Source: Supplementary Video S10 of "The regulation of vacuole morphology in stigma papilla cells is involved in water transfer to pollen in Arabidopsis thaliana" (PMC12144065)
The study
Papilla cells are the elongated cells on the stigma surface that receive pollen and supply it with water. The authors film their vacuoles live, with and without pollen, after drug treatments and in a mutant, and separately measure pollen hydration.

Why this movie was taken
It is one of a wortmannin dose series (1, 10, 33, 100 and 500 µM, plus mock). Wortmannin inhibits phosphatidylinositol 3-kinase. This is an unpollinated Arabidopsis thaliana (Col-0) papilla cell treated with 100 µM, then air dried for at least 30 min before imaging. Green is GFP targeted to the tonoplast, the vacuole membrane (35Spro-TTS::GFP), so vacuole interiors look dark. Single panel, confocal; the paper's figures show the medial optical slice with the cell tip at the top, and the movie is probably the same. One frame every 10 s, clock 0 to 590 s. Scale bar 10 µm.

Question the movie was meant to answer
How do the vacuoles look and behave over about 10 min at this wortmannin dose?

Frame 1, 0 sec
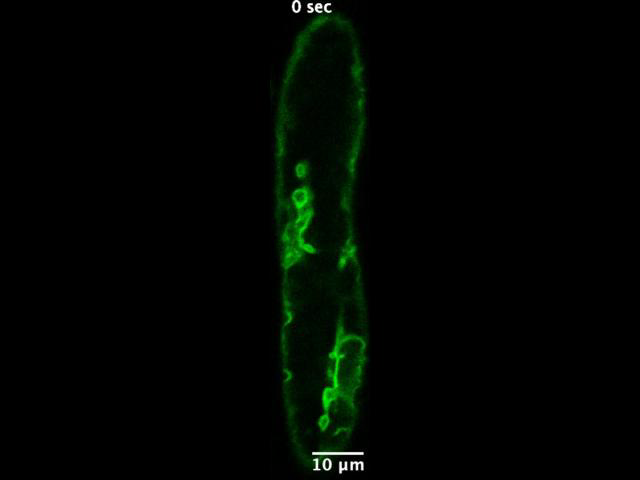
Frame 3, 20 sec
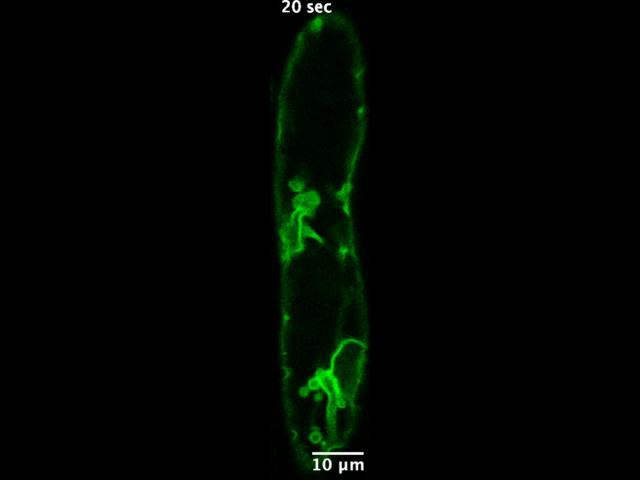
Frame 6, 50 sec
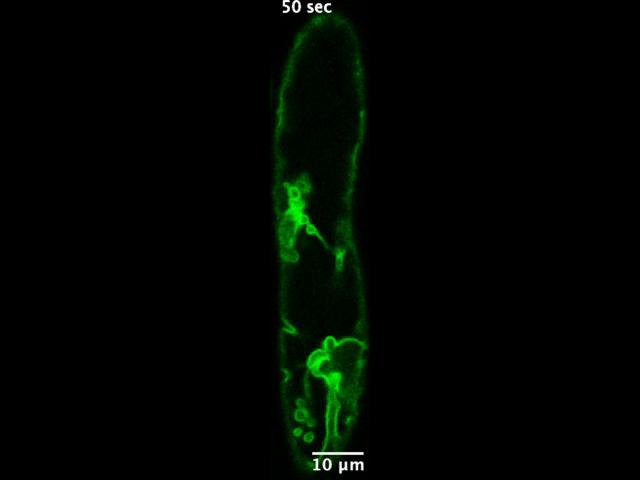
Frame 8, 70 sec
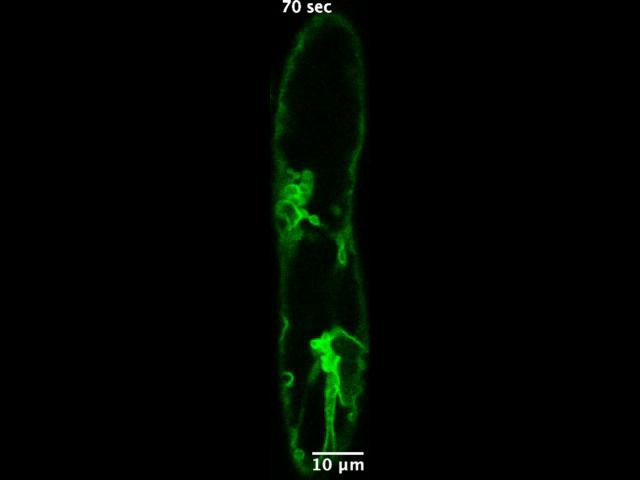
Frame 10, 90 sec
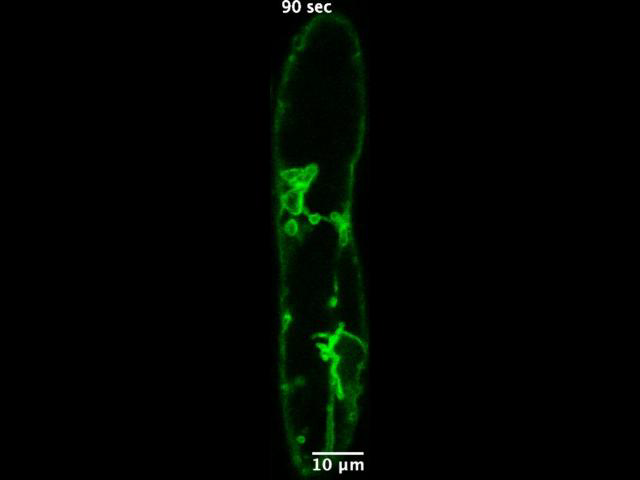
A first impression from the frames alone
Pocket pushes out a smooth cytoplasmic lobe that curls into a thick-walled cup, a possible bulb-forming intermediate. The pocket border is a simple slope at 20 s. By 30 s a smooth finger-like lobe with faint interior signal stands off it. By 50 s the same place holds a thick, bright C-shaped cup 3-4 µm across, opening toward the pocket, and by 60 s it has collapsed into a crumpled border. Bulbs in other plant cells are known to be multilayered folds of the tonoplast. A lobe that curls into a cup would be a direct route from sheet to bulb (inference), here started and then abandoned within about 30 s. The notes record the shapes but do not propose this mechanism.

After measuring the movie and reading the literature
Vacuole membrane lobe and cup, origin unresolved
In one drug-treated stigma cell the vacuole membrane shows, once, a lobe and 20 seconds later a C-shaped double rim, but this single-plane movie cannot show that one becomes the other or that the cup is a step in making the small membrane balls.

Papilla cells of the stigma hold a restless vacuole. In this one cell, treated with 100 µM wortmannin, a dim basal pocket is bordered by bright vacuole membrane. The first reader saw this border push out a lobe at 30 s, form a cup at 50 s and collapse by 60 s, and proposed a route from sheet to bulb.

What cannot be tested comes first. There is one slice, one colour and 10 s between frames, so nothing shows that lobe and cup are the same membrane, what moves them, or what fills them. The event was seen once.

The shapes are there: the cell barely moves, and the pocket roof is stable over 20-50 s, though not afterwards (0.57 at 60-70 s). Three details change the story. The lobe interior is about three times brighter than the pocket. The 40 s frame, missing from the first reader's montage, shows a broad triangular lobe whose tip joins a stalk and ring cluster. The cup's thick wall is two arcs about 1.8 µm apart with a filled gap and three to four times the roof's signal.

The reading I favour, at about 55%, is a strand-tethered protrusion that folds. Measurements against it: no tether is visible at 30 s, the outer reach is static over 40-70 s, and the bright signal keeps rising to 70 s. Pulling by actin is untested here; the paper's Fig. S1b shows actin bundles at constrictions in a different experiment.

A bulb in the making remains possible, at about 25%. A closed ring stands close by at 80 s, so 'abandoned' is not established. But rings were on the border at 0 and 20 s, before any cup, and later border rings appear without a cup being seen; the sampling makes this weak. The clearest ring-and-C series, at 480-520 s, runs from ring to open C to flat cortex. None of five other movies, one cell each and unevenly viewed, showed lobe, cup and bulb in order.

Fig. 4e shows this cell at one-minute steps and labels such structures 'invagination of the tonoplast'; the lobe and cup fall between panels. The idea is not new in kind: bulbs are already described as not entirely closed and formed by invagination into a double layer, as folded tonoplast associated with strands, and as invaginations. What is left is a single, ambiguous example in a new cell type. The authors took five z-slices per time point; those stacks, and faster ones with cytosolic and actin markers, would decide it.

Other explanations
1) Cup as an open bulb or bulb intermediate (about 25%). For: bulbs are described as not entirely closed and double-layered; the cup is double and bright; bright signal persists and a ring is nearby at 80 s. Against: closed rings were already on the border at 0 and 20 s ((330,395) wall 1329; (313,384) wall 1248), so no visible cup preceded them within the movie; later border rings (200-310 s) appear with no comparable cup seen, though 10 s sampling could miss it; the cup is larger than most rings.
2) Membrane passing through focus, or an oblique section of a differently shaped sheet (about 10%). For: single slice, lobe fill about three times the pocket, roof correlation falls to 0.57 at 60-70 s. Against: cell and roof are registered over 20-50 s, so a purely static sheet is unlikely.
3) A small flattened vacuole against the border, its two walls making the two arcs (about 10%). For: arcs 1.7-1.9 µm apart. Against: the gap is not dark like other lumens. Needs a cytosolic marker.
4) Drift, splice or compression artefact: unlikely.

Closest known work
Nearest, passages opened: PMC1190192 (Reisen 2005): bulbs at least twice as bright as the tonoplast; says 'bulb' means a spherical structure not entirely closed, perhaps from incomplete vesicle formation; supports invagination into a double-layered membrane. Same: open, double, bright membrane, so the proposed geometry is not new. Different: tobacco suspension cells under osmotic stress; no lobe-then-cup time sequence in the passages read. What is left as new: only one time series of these shapes in a wortmannin-treated papilla cell, with unproven identity. PMC4411111 (Han 2015, passages opened): bulbs as folded multilayer tonoplast associated with tonoplast or strands; bulb and strand dynamics may be related; seedlings. PMC3438137 (DMP1, passages opened): bulbs from invagination forming a double membrane. PMC5181587 (wortmannin-induced vacuole fusion in zig-1): search result only, not opened.

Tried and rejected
Drift or splice as cause (unlikely). 'Thick single wall' (two arcs). 'Faint' lobe interior (about 3x the pocket). Cup as a required bulb step (not supported). 'Abandoned' as a fact (not established: bright signal persists, ring nearby at 80 s). The hole detector of a check also picks up gaps between strands and misses rings visible by eye (for example at 170 s), so it supports only the named rings, not counts; I give no rate of rings with and without a cup. Pocket identity (cytoplasm, nucleus region or second vacuole) not settled.

